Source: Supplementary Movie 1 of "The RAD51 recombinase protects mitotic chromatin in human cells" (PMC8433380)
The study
The authors ask whether the DNA recombinase RAD51, and its phosphorylation at serine 14, matters in mitosis in human cells whose DNA may not be fully replicated. They compare the timing of mitosis in unedited cells, RAD51-edited cells and edited cells given back normal RAD51.

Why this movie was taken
It is the unedited control, a representative parental HEK293 cell. Cells were synchronised by a double thymidine block, released, held at the G2/M boundary for 5 h with the CDK1 inhibitor RO3306, then released into mitosis and filmed live on a confocal microscope. No aphidicolin or other drug was stated for this filming. Histone H2B is tagged with mCherry (chromatin, red) and Lamin B1 with GFP (nuclear envelope, green). Single panel; one frame every 4.5 min, with a printed clock running from 0 to 126 min. Scale bar 5 µm.

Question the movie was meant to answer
How do the chromatin and the nuclear envelope of a control cell change over time after release, and how long does mitosis take?

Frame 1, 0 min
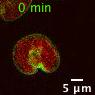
The system is the nucleus of a human HEK293 cell about to divide. H2B-mCherry marks its chromatin, and Lamin B1-GFP marks the lamina, the filament meshwork lining the inner nuclear membrane. Normally, active CDK1–cyclin B drives chromosome condensation and phosphorylates lamins, so the lamina disassembles and spindle microtubules can reach the kinetochores. Once every chromosome is properly attached, APC/C triggers cyclin B destruction and sister separation, and dephosphorylated lamins reassemble around each daughter genome. RO3306 held CDK1 off, so its removal starts the clock. This unedited cell, with normal RAD51, sets the reference timing against which RAD51-edited cells can be judged.

At 0 min the cell is still in a G2-like state, or at most very early prophase. A continuous Lamin B1 rim encloses chromatin that fills the nucleus without resolvable chromosomes, so envelope breakdown has not begun. The nucleus is nearly 20 µm across, consistent with replicated DNA, although size alone cannot prove replication is complete. Lamin B1 is concentrated at a deep cleft, where the envelope folds inward; the weaker lamin signal in the nuclear interior is probably more of that fold. The cleft may house the centrosomes, whose microtubules can indent the envelope, but neither is labelled. A neighbouring nucleus also retains its rim.

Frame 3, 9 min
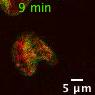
The cell has moved through prophase and is now dismantling its nuclear envelope, the expected result of CDK1 switching on within minutes of RO3306 removal. The lamina changes shape before it breaks up: by 4 min the nucleus has gained a second dent, about a quarter-turn round from the cleft, while its Lamin B1 rim is still largely continuous. By 9 min that rim is faint and patchy, and a remnant on one side stands off from the chromatin. The H2B signal has gathered into uneven clumps with gaps, indicating condensation, though single chromosomes are not resolved.

Lamin B1 at the cleft has weakened, yet its signal over the chromatin is about 40% higher than at 0 min, so the lamina is folding inward, or being cut more face-on, rather than dispersing; disassembly is incomplete. Phosphorylation probably loosens the filaments while dynein on microtubules drags and tears the envelope, as known from other work (PMC5974750); neither is labelled. Cell rounding could also shift the optical section, but would not readily explain both rim loss and clumping. This is probably the prophase–prometaphase transition.

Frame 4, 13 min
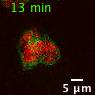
The cell is now probably in early prometaphase: its chromatin is compacting and separating from what is left of the lamina. H2B-mCherry has drawn in from about 160 to 130 µm² in section and brightened into dense clumps, although its longest axis has barely shortened, from about 17 to 16 µm. Much of the Lamin B1, mixed with chromatin at 9 min, now lies outside it as broken patches, with some persisting in the two indentations and among the chromosomes.

Condensin-driven compaction, together with loss of chromatin–lamina tethers, probably accounts for the contraction; spindle microtubules may also be starting to gather chromosomes, but they are unlabelled. Lamin B1 keeps a farnesyl lipid anchor, so in other human cells it stays with membrane after its filaments depolymerise, which would explain these lingering patches. A focus shift could contribute to the brightening, but not easily to the separation of the two markers. The chromatin still forms an irregular, notched mass with no metaphase plate, so alignment lies ahead.

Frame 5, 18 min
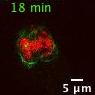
The cell is now in prometaphase, and its chromosomes appear to be gathering between two future spindle poles. The H2B mass has thinned in the middle to a dense band about 5 µm thick, flanked by the two indentations, while lobes still project at both ends. This H-like outline would fit centrosomes sitting in the opposing indentations, with kinetochore capture and chromokinesin pushing drawing chromosomes toward a plate between them, but the spindle is unlabelled and a tilted or shifted section could alter the shape. The chromatin's area falls by about 30%, to roughly 90 µm², while its length shrinks only from about 16 to 15 µm, so the change is mainly chromosomes moving in along the presumed spindle axis.

Lamin B1 has largely cleared from the central chromatin, leaving one spot in an end lobe. The rest persists outside as broken arcs, separated from the chromosomes by a gap on one flank, probably residual lamina on membrane pushed aside as the spindle forms. With the lobes not yet drawn in, alignment is incomplete.

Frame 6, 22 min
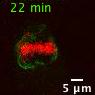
The cell has drawn its chromosomes into a metaphase-like plate, so congression is nearly complete 22 min after release. The lobes that spread the H2B mass over about 11 µm at 18 min have mostly collapsed into one bar, roughly 15 by 5 µm. Its length has hardly changed, so the chromosomes moved mainly along the presumed spindle axis. The plate formed between the two former indentations, which strengthens the guess that the poles lie there. Kinetochore motors such as CENP-E, microtubule turnover and chromokinesin pushing probably drove this alignment; a section shift alone would not easily remove lobes on both sides.

A faint H2B tail at one end and a dim patch off the opposite face may be late-aligning chromosomes or out-of-focus chromatin, so I would call this late prometaphase to early metaphase. The Lamin B1 spot within the chromatin is no longer visible, but broken arcs still surround the plate, probably membrane-bound remnants outside the spindle. No sister separation is visible.

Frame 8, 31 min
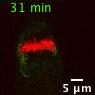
The cell has completed visible chromosome alignment and is in metaphase, with no sister separation yet. The dim H2B patch off one face of the plate has gone by 27 min, and the tail at the plate's end has gone by 31 min. This supports late-aligning chromosomes being drawn in, although chromatin leaving the focal plane remains possible. The plate is slightly thinner and cleaner-edged, about 14 by 4 µm, and gently curved and tilted, probably because the spindle is rotating or shifting. The spindle checkpoint may still be restraining APC/C, or cyclin B destruction may already have begun; neither is visible.

The lamina is now largely dispersed. Lamin B1 over the chromosomes falls to a low floor by 27 min and stays there, while a weak, diffuse signal spreads through the cytoplasm on both sides of the plate. Depolymerised lamin, free or on ER membrane, probably makes this pool. Some material disperses more slowly: clear arcs and a patch beyond the plate persist at 27 min and look fainter and fragmented at 31 min, though bleaching, focus and compression could exaggerate that fading.

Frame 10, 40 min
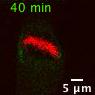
The cell is still in metaphase at 40 min, its chromosomes held in one plate with no visible sister separation, while the spindle appears to be turning. The H2B plate rotates steadily in one direction, about 30° in 9 min, without breaking up. Dynein anchored at the cortex, pulling on astral microtubules, commonly rotates human spindles this way. Neither is labelled here, and whole-cell movement could contribute. The plate stays about 4 µm thick but bows more strongly by 40 min, perhaps from uneven spindle forces or a changed section.

The plate has now persisted for roughly 18 min since it formed. Checkpoint signalling may still be restraining APC/C, or cyclin B may be falling unseen; an aligned plate alone does not distinguish these.

Lamin B1 still forms a clear arc beside one plate end at 36 min, fainter by 40 min, so some remnants survive and their brightness varies partly with focus. The diffuse Lamin B1 pool fills the cytoplasm but leaves a darker zone around the plate, probably where the spindle excludes lamin-bearing membrane. No lamina is re-forming on the chromosomes.

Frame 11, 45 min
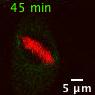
The cell is still in metaphase at 45 min, about 23 min after its plate formed, and its sister chromatids have not visibly separated. The H2B plate has tilted by roughly another 15° and lost most of its bow, so the bend at 40 min was temporary. Rebalanced spindle forces probably straightened it, although a changed section through a curved plate would look similar.

The plate is at most slightly thicker, about 4 rather than 3.5 µm, and a faint H2B tail extends from one end. No gap divides it lengthwise, so I would not call this anaphase. A tilted plate or small chromosome oscillations could explain the small broadening, while separation too slight to resolve remains possible.

Lamin B1 persists as weak patches beside both plate ends and as a diffuse cytoplasmic pool, which outlines a dark oval around the chromosomes, probably the spindle region. Lamin B1 over the chromosomes has stayed at the same low level since 27 min; this lack of recruitment fits continued high CDK1 activity, which is not measured here.

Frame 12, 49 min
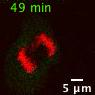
The cell has entered anaphase: its sister chromatids separated between 45 and 49 min, and the spindle has pulled them into two chromosome sets. The single H2B plate is replaced by two curved masses whose centres lie about 12 µm apart, roughly perpendicular to the old plate. That averages at least 2.6 µm/min, fast compared with the roughly 23 min wait at metaphase. This switch normally follows satisfaction of the checkpoint: APC/C destroys securin and cyclin B, and separase cuts cohesin. Shortening kinetochore microtubules (anaphase A) and spindle elongation (anaphase B) probably both contribute, but cannot be separated here.

Both sets curve with their ends trailing toward the midzone, as expected when centromeres lead. One set has a faint H2B tail pointing inward, and a weaker signal nearly reaches the sister's end. Trailing arms could produce this, and blur adds to it, so a continuous chromatin bridge is not established, though a thin one could escape detection.

Lamin B1 remains diffuse in the cytoplasm, excluded from the chromosomes and the space between them, with no rim around either set. Envelope breakdown to anaphase took about 36–45 min.

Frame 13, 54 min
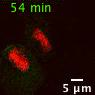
The cell is now in late anaphase, probably nearing telophase, and its two chromosome sets are still moving apart, but much more slowly. Their centres are about 13 µm apart, against roughly 12 µm at 49 min, or about 0.3 µm/min. Most poleward movement was probably already complete, leaving spindle elongation to dominate, though poles and microtubules are unlabelled.

Each H2B arc has straightened into a bar about 10 µm long, as expected if trailing chromosome arms catch up with their centromeres. The inward H2B tail has gone, consistent with lagging arms being drawn in, and no bridge is visible. The set farther from the Lamin B1 haze is now thinner and dimmer; it has probably tilted or left focus, rather than received less DNA.

Lamin B1 over both sets has risen for the first time above its flat metaphase level, by roughly a third to two thirds, with weak patches close to the brighter set but no continuous rim. This probably marks the start of recruitment as CDK1 substrates are dephosphorylated; in other cells lamin B1 gathers on the chromosome surface at the anaphase–telophase transition (PMC8427529). Cytokinesis cannot be judged from these markers.

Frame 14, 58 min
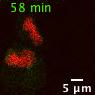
The cell is probably entering telophase: its two chromosome sets have almost stopped moving apart and are now turning independently, while Lamin B1 returns to both. Their centres remain about 13 µm apart, as at 54 min, although movement through depth would be missed. The line joining them has swung by roughly 25°. The set nearer the Lamin B1 haze has turned by about 50° and is no longer parallel to its sister, bringing their ends on one side closer together. Loosening of the spindle, furrow ingression or early reshaping of the daughter cells could allow this; none is labelled.

That set has also broadened into a notched mass about 12 by 6 µm, with one half dimmer. It may be starting to decondense, but tilting toward a more face-on view explains this just as well.

Lamin B1 over each set is now about twice its metaphase level, and a weak, broken fringe follows part of the nearer set's edge. A rise on both genomes at once favours recruitment as CDK1 substrates are dephosphorylated over remnants that merely drifted close. Neither set has a continuous rim, so a complete lamina is not established.

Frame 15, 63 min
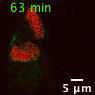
The cell is in early telophase, with its chromosome sets parted and Lamin B1 gathering on both, though no continuous rim encloses either. Their centres are about 14 µm apart, barely more than at 58 min, so anaphase movement has nearly run out. The pair has shifted together by about 3 µm, which points to movement of the whole cell or the stage rather than spindle force. The turning seen at 58 min has largely slowed.

The set nearer the Lamin B1 haze is now cup-shaped, with dense H2B on its poleward side and dimmer chromatin facing its sister. Its sister is also slightly thicker. Early decondensation is possible, but tilt in depth remains as likely.

Lamin B1 signal over both sets stays at more than twice its metaphase level, and a thin line now marks part of the cup's poleward edge. This continues the recruitment that began at 54–58 min. A roughly 5 µm Lamin B1 strand also lies beside one end of the cup, clear of the chromatin and pointing toward the midzone; it is probably membrane-bound lamina not yet reused.

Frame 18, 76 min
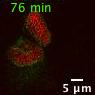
The cell is in telophase and is building a lamina around each daughter genome. The Lamin B1 already gathered on both sets sharpens into edges: thin, broken lines appear along the poleward and inner edges of the cup by 72 min, and by 76 min a weaker outline also follows the sister's flanks. Falling CDK1 activity and phosphatases probably let lamins repolymerise on returning membrane. In other mammalian cells, membrane carrying B-type lamins covers the peripheral chromosome regions in early telophase (PMC11123513). Neither rim is continuous, and compression at chromatin edges could mimic some of this signal.

The chromatin sets also enlarge: the cup lengthens from about 12 to 13 µm and dims, while its sister thickens from about 4 to 5 µm. Decondensation and nuclear import probably contribute, although tilt remains possible. Their centres, about 14 µm apart at 63–67 min, come back to about 13 µm, and their nearest ends draw closer, so the genomes have begun to approach each other.

The Lamin B1 strand beside the cup persists as a diffuse patch facing the midzone, favouring a remnant that has not yet been reused.

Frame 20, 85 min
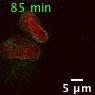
The cell is in late telophase, and Lamin B1 is now outlining much of both daughter genomes. By 81 min a thin line follows most of the cup's poleward edge; by 85 min it is straighter and turns around the end nearest the sister. The sister has a clearer outline around its own near end and along part of its outer flank. This repeat over two frames strengthens the case for lamina reassembly, probably dephosphorylated Lamin B1 polymerising beneath resealing membrane, but neither rim is visibly complete.

The cup-shaped genome is also expanding: its H2B is dimmer and more even, dim chromatin now domes over its hollow side, and it exceeds 16 µm long, with one end outside the field. Decondensation and nuclear import probably contribute, though flattening or tilt could too. The sister remains denser and about 5 µm thick, so the two may differ in pace or merely in orientation.

The midzone-side Lamin B1 patch persists beside the cup, apparently still unincorporated.

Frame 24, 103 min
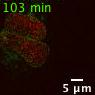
The cell is passing from late telophase into what looks like early G1: two daughter nuclei are expanding inside newly built laminas. The sister genome stays a dense bar about 5–6 µm thick at 90 min, opens on its inner side by 94 min, and becomes a bean-shaped nucleus roughly 17 by 9 µm by 103 min. Its H2B is dimmer and more even, as expected if nuclear import swells the nucleus while chromosomes decondense. The opening within one frame suggests rotation also contributed, so its earlier compactness was probably partly orientation; bleaching may add to the dimming.

The former cup rounds at one end into a lobe about 10 µm across. By 99 min, Lamin B1 traces nearly all of that lobe's edge, the most convincing new lamina so far, although its other end lies outside the field.

The nuclei now lie nearly side by side, their centres closing from about 11 to 9 µm. Daughter cells often respread and bring their nuclei back together after division, probably the case here. Diffuse Lamin B1 beyond the former cup thins as the rims sharpen, probably lamin drawn into the nuclei, though movement or bleaching may contribute. The midzone patch does not visibly join a rim; it drifts to the field edge, while another patch lies on the cup's outer side and a spot appears between the nuclei.

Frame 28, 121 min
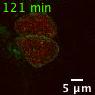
The two daughter nuclei are settling into an early G1-like state, finishing their laminas and changing shape more than growing. The former cup, more than 19 µm long with one end out of view at 103 min, has become a rounder nucleus about 17 by 12 µm. Lamin B1 now follows most of its edge. Continued lamina assembly and import probably round it out, although tilt could contribute. The sister stays about 17 by 9 µm, so its main expansion had already happened; its H2B is more even, and its own rim is fainter.

Where the nuclei face each other, Lamin B1 forms a nearly continuous band from 108 min, strongest at 117 min, probably two adjacent laminas too close to resolve. The spot between them is no longer distinct and may have joined this band. Lamin B1 beside the former cup persists without H2B, perhaps remnant or out-of-focus lamina.

No micronucleus or chromatin bridge is visible. Without a membrane marker, completed cytokinesis remains unproven.

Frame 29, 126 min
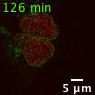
The two daughter nuclei remain in an early G1-like state, and the last interval brings reshaping but no new stage. The sister nucleus shortens from about 18 to 16 µm with little change in width, and the former cup shortens from about 17 to 14 µm, losing length on its outer side. Gradual rounding or cell respreading may contribute, but such quick changes could equally be rotation or a different section. The sister's Lamin B1 rim now shows better around one end, so its faintness at 121 min was probably partly focus. The band between the nuclei is weaker and patchier, while the patch beside the former cup persists.

In this unedited cell, envelope breakdown began by about 9 min, chromosomes aligned by 22–31 min and anaphase began at 45–49 min. Lamin B1 returned to both genomes from 54–58 min and formed convincing rims at 81–99 min. Breakdown to first lamin return thus took roughly 45–55 min, and to clear rims roughly 70–95 min. RAD51 itself is not seen; its role can only be judged against edited and rescued cells.

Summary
The dividing HEK293 cell took its nucleus apart, sorted its chromosomes and built two new nuclei. CDK1 activity, restored when RO3306 is removed, normally drives condensation and lamin phosphorylation; its later loss allows the lamina to return. Neither CDK1 nor the spindle was labelled, so these causes come from other work.

At 0 min a continuous Lamin B1 rim enclosed the chromatin. By 9 min the rim was broken and the H2B-marked chromatin was clumping. Chromosomes gathered between two nuclear indentations by 18 min, formed a plate by 22 min and looked fully aligned by 31 min, when most Lamin B1 had left the chromatin and a diffuse pool filled the cytoplasm. The plate turned but stayed whole until 45 min. By 49 min the sister chromatids lay about 12 µm apart; separation slowed to about 13 µm at 54–58 min and peaked near 14 µm. Lamin B1 began returning to both sets at 54–58 min, sharpened into broken edges by 72–76 min and formed convincing rims at 81–99 min. Meanwhile the chromatin expanded and the nuclei drew back to about 9 µm apart, leaving two early G1-like nuclei at 126 min. Cytokinesis was not visible.

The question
The movie answers the question partly. The order of events is clear: rim loss and condensation (4–9 min), alignment (22–31 min), sister separation (45–49 min), lamin return (from 54–58 min) and rim completion with chromatin expansion (72–103 min). Envelope breakdown to anaphase took about 36–45 min. Breakdown to first lamin return took roughly 45–55 min, and to convincing rims roughly 70–95 min. The end is less certain because the new rims were faint and gradual, one genome partly left the field, and Lamin B1 reports the lamina rather than membrane sealing. Mitotic entry was also synchronised by drug release. In the companion movies, an edited S14A cell took about 85–90 min from rim loss to separation and a rescued cell about 40–45 min, so this control resembles the rescued cell. These are single representative cells; they suggest a role for serine 14 but give no variation.

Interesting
1. Lamin B1 returned to both genomes within 5–10 min of visible anaphase, yet separate patches lasted to the end without H2B. Early return fits lamin B1 gathering on chromosomes at the anaphase–telophase transition in other cells (PMC8427529). Some lamin may escape reuse, but the patch beside a daughter at 126 min, first clear at 90 min on its outer side, is not the midzone remnant, and could be a neighbouring cell. Photoconvertible Lamin B1 with an ER marker, imaged in depth, would test this.

2. The 0 min cleft and a second dent at 4 min, about a quarter-turn away, were joined by a line close to the later spindle axis. Centrosomes may indent the envelope and set that axis: invaginations at G2–M have been reported, and RPE-1 cells place centrosomes on the shortest nuclear axis, though two cancer lines do not (PMC10791920). I am moderately confident of the alignment, less of the cause. Centrosome and microtubule labels, with dynein inhibition, would test it.

3. The plate lasted about 23 min while turning some 40°. A rescued cell in a companion movie waited about as long, so the wait may be usual under this protocol. Late attachments, slow cyclin B destruction or recovery from RO3306 could explain it; rotation need not cause it. Mad2 and cyclin B reporters, in unsynchronised cells too, would separate these.

